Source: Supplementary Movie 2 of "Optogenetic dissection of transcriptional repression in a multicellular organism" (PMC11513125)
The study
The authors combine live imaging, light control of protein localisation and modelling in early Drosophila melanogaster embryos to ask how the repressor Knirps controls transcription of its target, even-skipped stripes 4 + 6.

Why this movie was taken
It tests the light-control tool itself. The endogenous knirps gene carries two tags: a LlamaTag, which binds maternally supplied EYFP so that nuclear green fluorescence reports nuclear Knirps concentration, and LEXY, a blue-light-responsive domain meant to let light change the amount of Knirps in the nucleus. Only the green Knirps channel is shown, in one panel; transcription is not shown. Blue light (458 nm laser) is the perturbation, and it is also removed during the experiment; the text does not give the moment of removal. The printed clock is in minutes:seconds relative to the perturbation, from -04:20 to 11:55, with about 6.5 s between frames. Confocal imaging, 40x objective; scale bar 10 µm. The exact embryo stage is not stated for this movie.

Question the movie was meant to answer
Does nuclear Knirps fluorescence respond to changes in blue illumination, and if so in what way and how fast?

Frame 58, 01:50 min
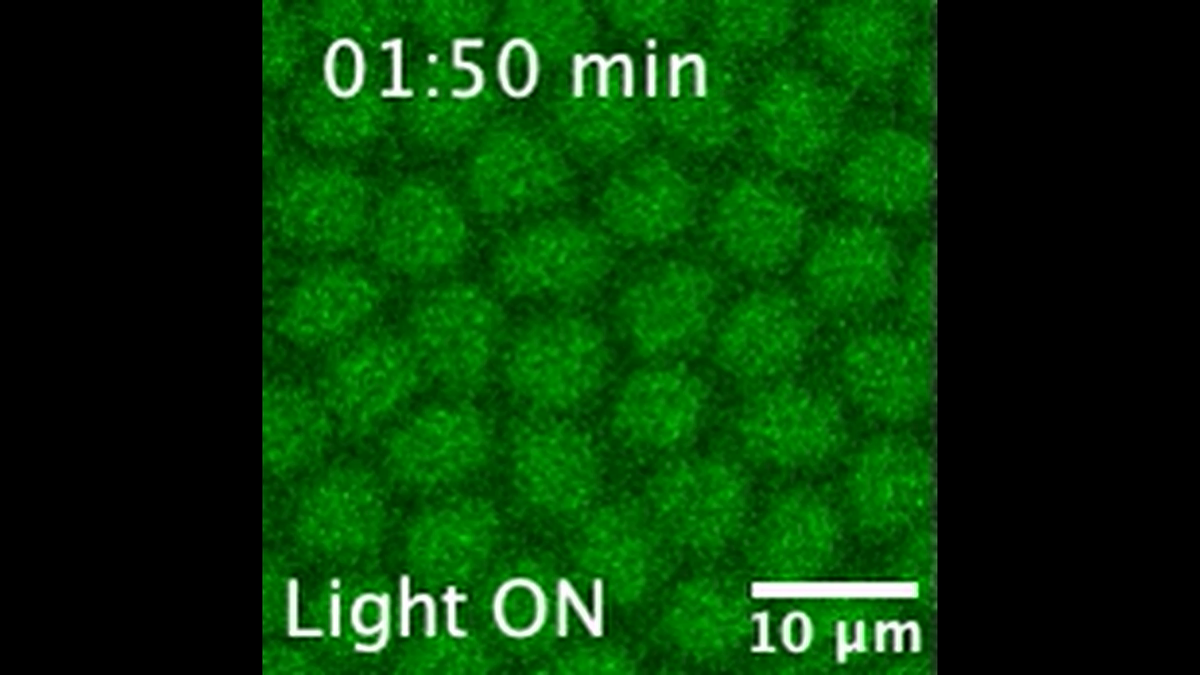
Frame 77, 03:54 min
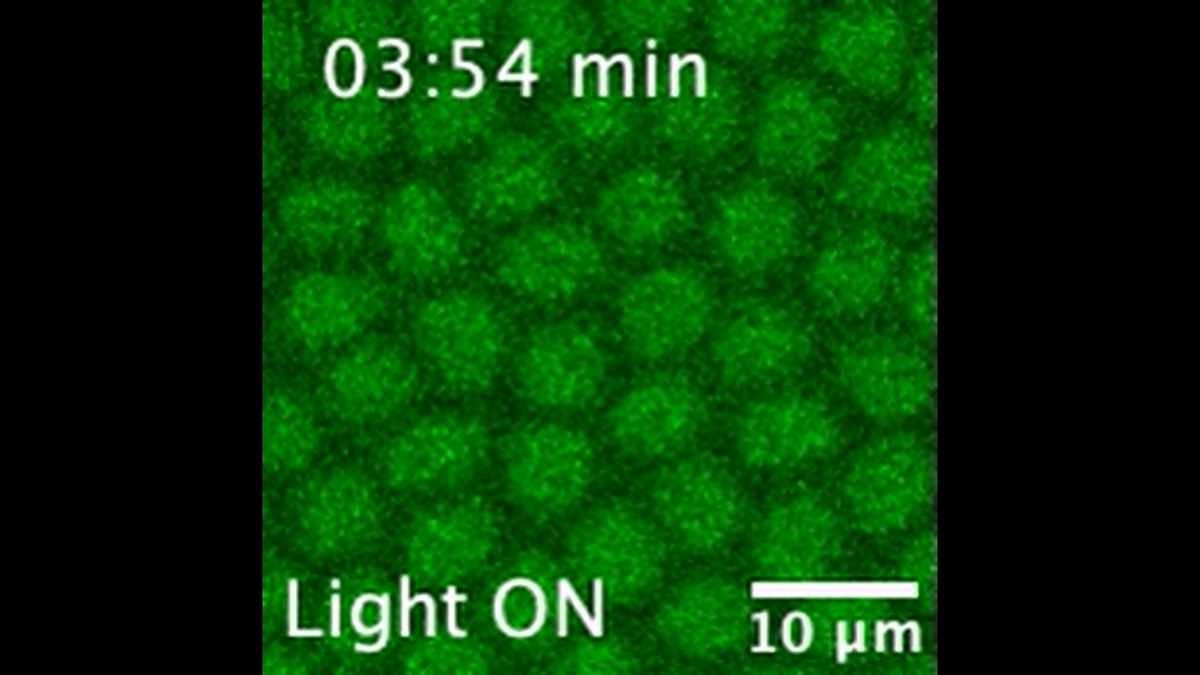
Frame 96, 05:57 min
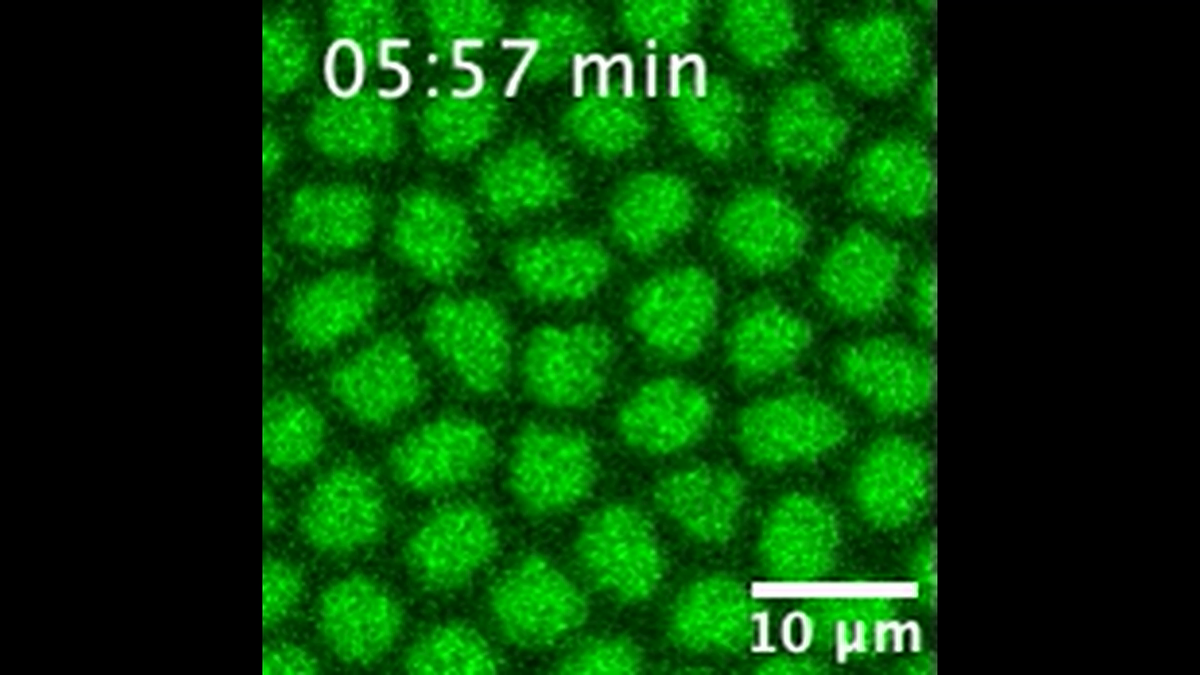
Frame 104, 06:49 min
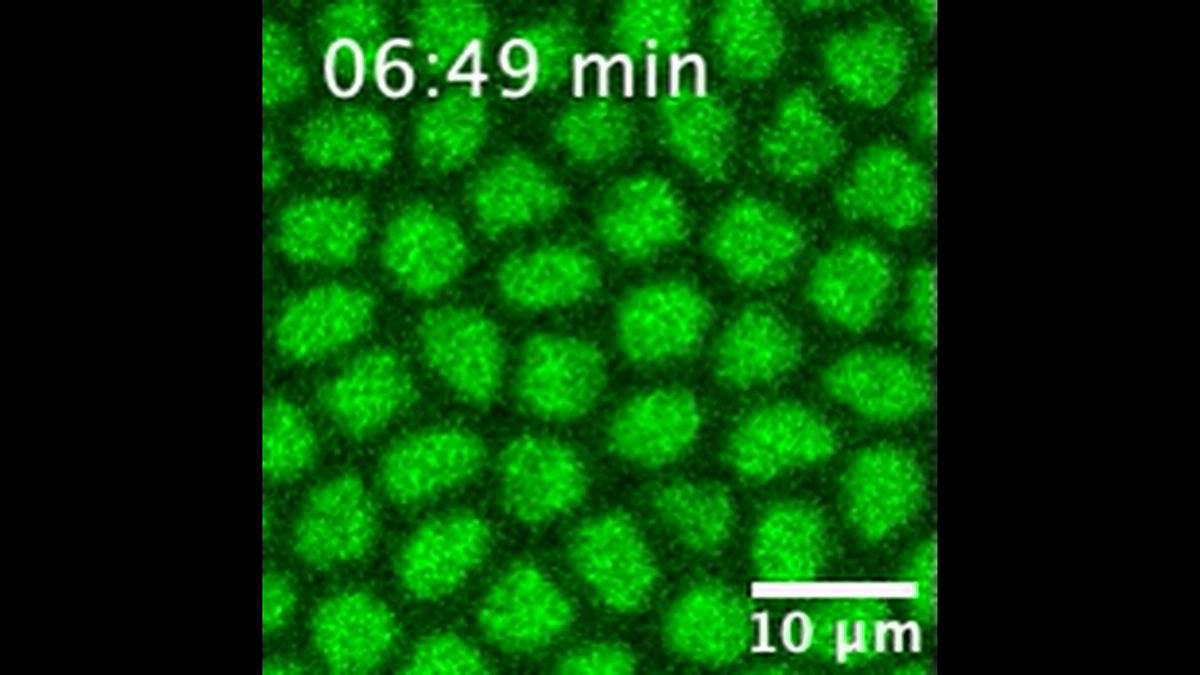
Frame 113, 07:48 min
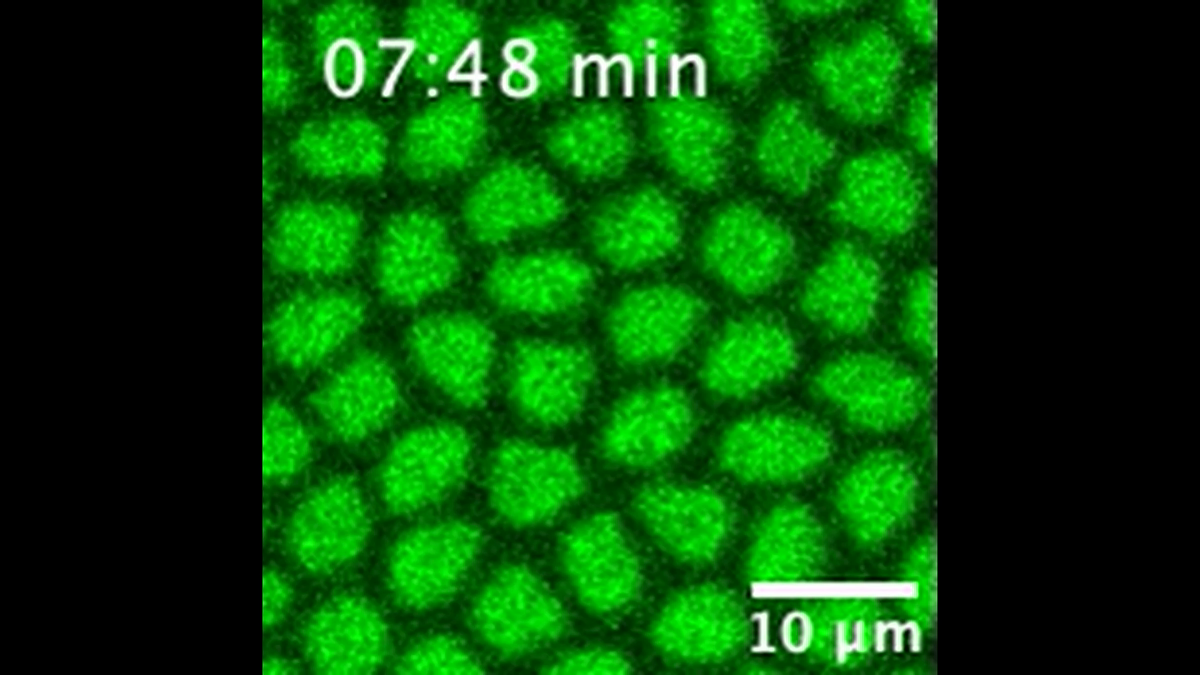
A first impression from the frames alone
A second, late dimming of nuclear Knirps just before the light goes off. The notes describe a flat plateau under blue light to 03:54, and 04:00 still fits it. At 04:26, with light still on, nuclei look clearly dimmer across the field and stand out less from the cytoplasm, with no matching shift of nuclear positions. A steady-state balance of import and export does not predict a late synchronous drop. Possible causes are a change in light dose or imaging settings, a small axial shift, video compression, or a further step of export. It matters because the refilling half-time depends on which low level recovery starts from.

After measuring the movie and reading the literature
The late dimming is a contact-sheet brightness artefact
Knirps in the nuclei does not visibly fade a second time before the blue light goes off: in this movie its brightness stays level to within about 1-2%, and the frame looked dark only because it was shown on a sheet with much brighter frames.

Two tests could not be run: the raw stack and the laser, gain and z records were not available, and no other movie includes light-off. What follows concerns one compressed 8-bit movie.

The question was whether Knirps leaves the nuclei in a second step during the last half minute of blue light. In the decoded movie it does not. Between 04:00 and 04:26, 9 of 24 nuclei are lower and 15 of 24 are higher, a mean change of +0.5% (SEM 0.55). The whole-field nuclear mean stays at 114.9 to 115.7 in frames 78-83, and cytoplasm at 79.3 to 80.1. The nuclear/cytoplasmic ratio stays at 1.53 to 1.55 until the light goes off.

The measure can see such events. It records the onset (163.7 to 131.3 in two frames) and the rise at light-off (115.6 to 128.4). Artificial dimming of frame 82 makes 21 of 24 nuclei lower at 3% and 24 of 24 at 5%, but only 14 of 24 at 1%. A dimming visible by eye is excluded; one of 1-2% is not.

The source of the impression can be reproduced. Among bright recovery frames, frame 82 looks dark; beside light-on frames it looks like 77 and 78. When bright frames are added to a sheet of 77, 78, 82 and 83, all four look equally dark. The first reader's sheets broke between 78 and 82. That the viewer scales each sheet separately is inferred from this behaviour, as its code was not read.

Against this reading, I found small falls earlier. Nuclei drop 1.7% from 03:28 to 03:41 (20 of 24 lower) after a small upward step. Fig. 1G (55 nuclei) shows a bump near 3.7 min that falls back before 4 min. Both end before the claimed window, and their cause is untested.

Otherwise the paper agrees. Fig. 1G is level from about 4 min to light-off, Fig. 3D is level, and 4 of 4 embryos in Supplementary Fig. 9 show no late synchronous drop. Movies 3 and 4, with blue light kept on, show none (0 of 2).

The nearest papers opened, on LEXY (PMC4748110) and iLEXY (PMC8387026), report no second late drop in the passages read, and nothing new remains here. In this movie recovery starts from the plateau, so the worry about the refilling half-time loses its basis. The finding is a display artefact and needs no follow-up.

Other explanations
(1) Second export step: needs most nuclei lower; 9 of 24 are, and 3% would give 21 of 24. About 1%. (2) Change of 458 nm dose, gain or laser power in frames 79-83: no step in nuclei, cytoplasm, noise or percentiles; metadata unavailable. Below 1%. (3) Axial or lateral shift: lateral shift 2.1 px or less; depth not recorded, but no intensity or contrast change is left to explain. Below 1%. (4) Compression or repeated frame: frame-to-frame differences steady at 13.1-13.5 to frame 83. Below 1%. (5) Movie rescaled by the authors so as to hide a raw drop: Fig. 1G, plotted from nuclear traces, has no drop there. Below 1%.

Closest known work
PMC11513125 (source; passages and Figs 1-3 opened): same experiment; one fast export and then a plateau, no late drop at the claimed time. PMC4748110 (LEXY; passages opened): same tag, cultured cells, reversible export; no late second drop in the passages read. PMC8387026 (iLEXY; passages opened): improved tag in fly embryos, export t1/2 < 30 s, recovery 5-50 min by variant; none in the passages read. PMC11574349, PMC11993255 (Dorsal export; search hits only, not opened). Three searches gave no biphasic decline. Nothing is left as new.

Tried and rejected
Whole-field and per-nucleus intensity, cytoplasm, fixed-mask ratio, noise, percentiles, frame differences and shifts: no drop. Artificial dimming: found at 3% and above, not at 1%. Small upward steps at frames 16, 27, 38 and 73, and the 1.68% fall from 73 to 75, lie outside the window; cause untested. Nuclear/cytoplasmic ratio rises slowly under light, 1.40 to 1.45 here and 1.45 to 1.59 in Movie 4, opposite to the claim; not pursued.

